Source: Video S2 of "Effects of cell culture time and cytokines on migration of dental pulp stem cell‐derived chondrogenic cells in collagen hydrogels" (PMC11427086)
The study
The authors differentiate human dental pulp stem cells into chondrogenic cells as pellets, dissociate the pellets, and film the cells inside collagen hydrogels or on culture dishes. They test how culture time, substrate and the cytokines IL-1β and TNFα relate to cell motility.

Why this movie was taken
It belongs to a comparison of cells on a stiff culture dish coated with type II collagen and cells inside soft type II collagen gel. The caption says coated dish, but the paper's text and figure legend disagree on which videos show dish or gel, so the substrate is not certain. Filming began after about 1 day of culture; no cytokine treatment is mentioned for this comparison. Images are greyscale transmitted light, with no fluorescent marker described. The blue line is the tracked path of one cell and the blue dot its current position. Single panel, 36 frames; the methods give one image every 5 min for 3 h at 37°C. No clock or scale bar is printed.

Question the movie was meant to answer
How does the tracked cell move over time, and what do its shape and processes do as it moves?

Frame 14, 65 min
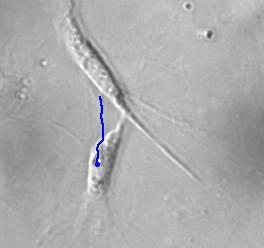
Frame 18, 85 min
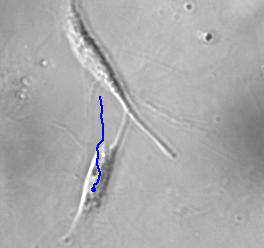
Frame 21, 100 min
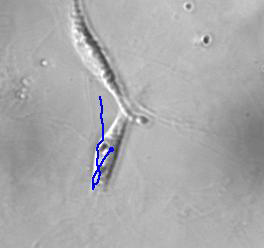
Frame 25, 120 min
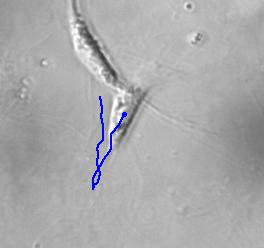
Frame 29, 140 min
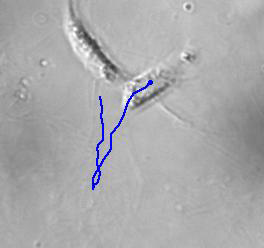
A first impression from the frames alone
The tether under tension becomes the new leading end, at the cell-cell contact rather than away from it. Seen: the front away from the neighbour disappears by 95 min. The tether widens and fills with granular cytoplasm by 100 min, and by 120 min the contact end is a broad front that carries the cell past the neighbour. Established: in contact inhibition of locomotion, for example N-cadherin contacts in neural crest, protrusion is suppressed at the contact and promoted at the free edge. Inference: this contact served first as rear anchor and then as the site of repolarisation, the opposite of that rule. Alternatives are recoil followed by chance protrusion, or protrusion only at the part of that end freed when the neighbour withdrew.

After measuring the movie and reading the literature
Cell reverses and crosses beyond its neighbour
In one movie of one pair of cells, a crawling cell loses its front, turns back along the thin tail that joins it to a neighbour and moves off past that neighbour; fine new processes first appear on open ground beyond the neighbour, so the movie does not show that the cell-cell contact made the new front.

The tests that would decide the first reader's claim cannot be run: there are no membrane labels, no actin or Rac reporter, and only one tethered pair (1 event, 1 of 4 movies). What follows describes that event.

The tracked cell crawls down for 85 minutes, drawing out a thin process that joins it to an elongated neighbour. Between 85 and 100 minutes it reverses. The dot steps back by 90 minutes and jumps 22 pixels by 95; in that interval the lower front vanishes and the thin process thickens and fills with granular cytoplasm. Background and frame checks are clean. Movement continues for 80 minutes, so recoil alone does not explain it. This half of the observation is right.

The other half, that the front arises at the contact, is not shown. From 95 minutes a fine process rises above all 40 background boxes on the opposite side of the neighbour's tail, facing open substrate. A longer path detects it clearly only from 105 minutes. The broad front later spreads in that direction. A similar process was there at 0-30 minutes. Either the rear process already crossed the neighbour, or it gained free substrate as the neighbour's tail withdrew between 95 and 105 minutes.

I cannot tell whose early processes these are. A fibre beside them did not follow the tracked cell from 20 to 90 minutes. Later it swings, but in step with the neighbour's vertical drift as closely as with the tracked cell (r = -0.97 and 0.97), and step-by-step correlations are weak. My earlier use of that correlation as evidence of ownership fails, and I lowered the crossing reading to about 0.45. Tension on the tether was not measured.

Contact inhibition predicts suppressed protrusion at the contact and protrusion at a free edge. Processes first seen on the free far side do not contradict it, and this contact was at the rear. Front loss, compaction and a new lamellipodium at the opposite end occur in single cells without neighbours. Movie S4 also reverses without a visible tethered neighbour; S1 and S3 do not reverse.

The paper reports this reversal: Fig 3b arrows mark the lower and then the right-hand process, and the text attributes it to extension on the opposite side. It does not mention the neighbour.

Verdict: a real, already reported reversal. The unreported remainder is one cell that takes its neighbour-joined end as front and passes beyond the neighbour. Contact-driven repolarisation is untested, and I rate it unlikely.

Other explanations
1. Contact-induced front (first reader). For: the end that took over is at the junction, and a link to the neighbour persists to the end. Against: the first new processes seen are on the far, free side; a cell that loses one of two ends has only the other. Needs membrane labels, a Rac or actin reporter and many pairs; none available. About 0.08.
2. Elastic recoil then chance protrusion. For: one 22 px step at 90-95 min. Against: far-side process in the same interval and sustained movement. As full explanation about 0.1.
3. The front is the neighbour's. For the broad front about 0.03: granular cytoplasm of the tracked cell moves into it continuously and the neighbour stays separate. For the first fine processes and the fibre about 0.4: a check does not separate the two cells, and the fibre could also be matrix.
4. Return over its own footprint. The early return overlaps the outgoing track; the later course does not. Possible contributor, untested.
5. Drift, splice or repeated frames: rejected.

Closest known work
PMC11427086 (source, opened): same cell, same switch of leading and trailing processes. Left over: the end that takes over is joined to a neighbour, and the cell passes beyond that neighbour.
Nearest outside: PMC7153896 (opened): single cells on microlanes lose the front, compact and form a lamellipodium at the opposite free edge. Same sequence; no neighbour, and lane ends set the turn.
PMC3773336 (opened): colliding neural crest cells on lines collapse the front at the contact and re-form it away; some adhere or walk past. Here the contact is at the rear.
PMC5161303 (opened): reversal, sticking, walk-past and chaining; cites 1.6% walk-past in neural crest.
PMC2913244 (opened): N-cadherin contact lowers Rac1 there and raises it at the free edge; when blocked, cells overlap. No tether.
PMC8257581 (opened): cells reverse onto their own footprints; matches only the early return.

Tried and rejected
First dot tracker locked onto the drawn path; redone with frame differences. Straight far-side kymograph missed the curved process; a curved path, drawn by hand after seeing the frames, detects it securely only from 105 min; a local box against 40 empty boxes dates it to 95 min. The fibre's correlation with the dot was first taken as evidence of ownership; the matching correlation with the neighbour removed that argument. Tension and absolute tether width not measurable. Searches on underlapping and retraction-induced spreading found no closer paper.

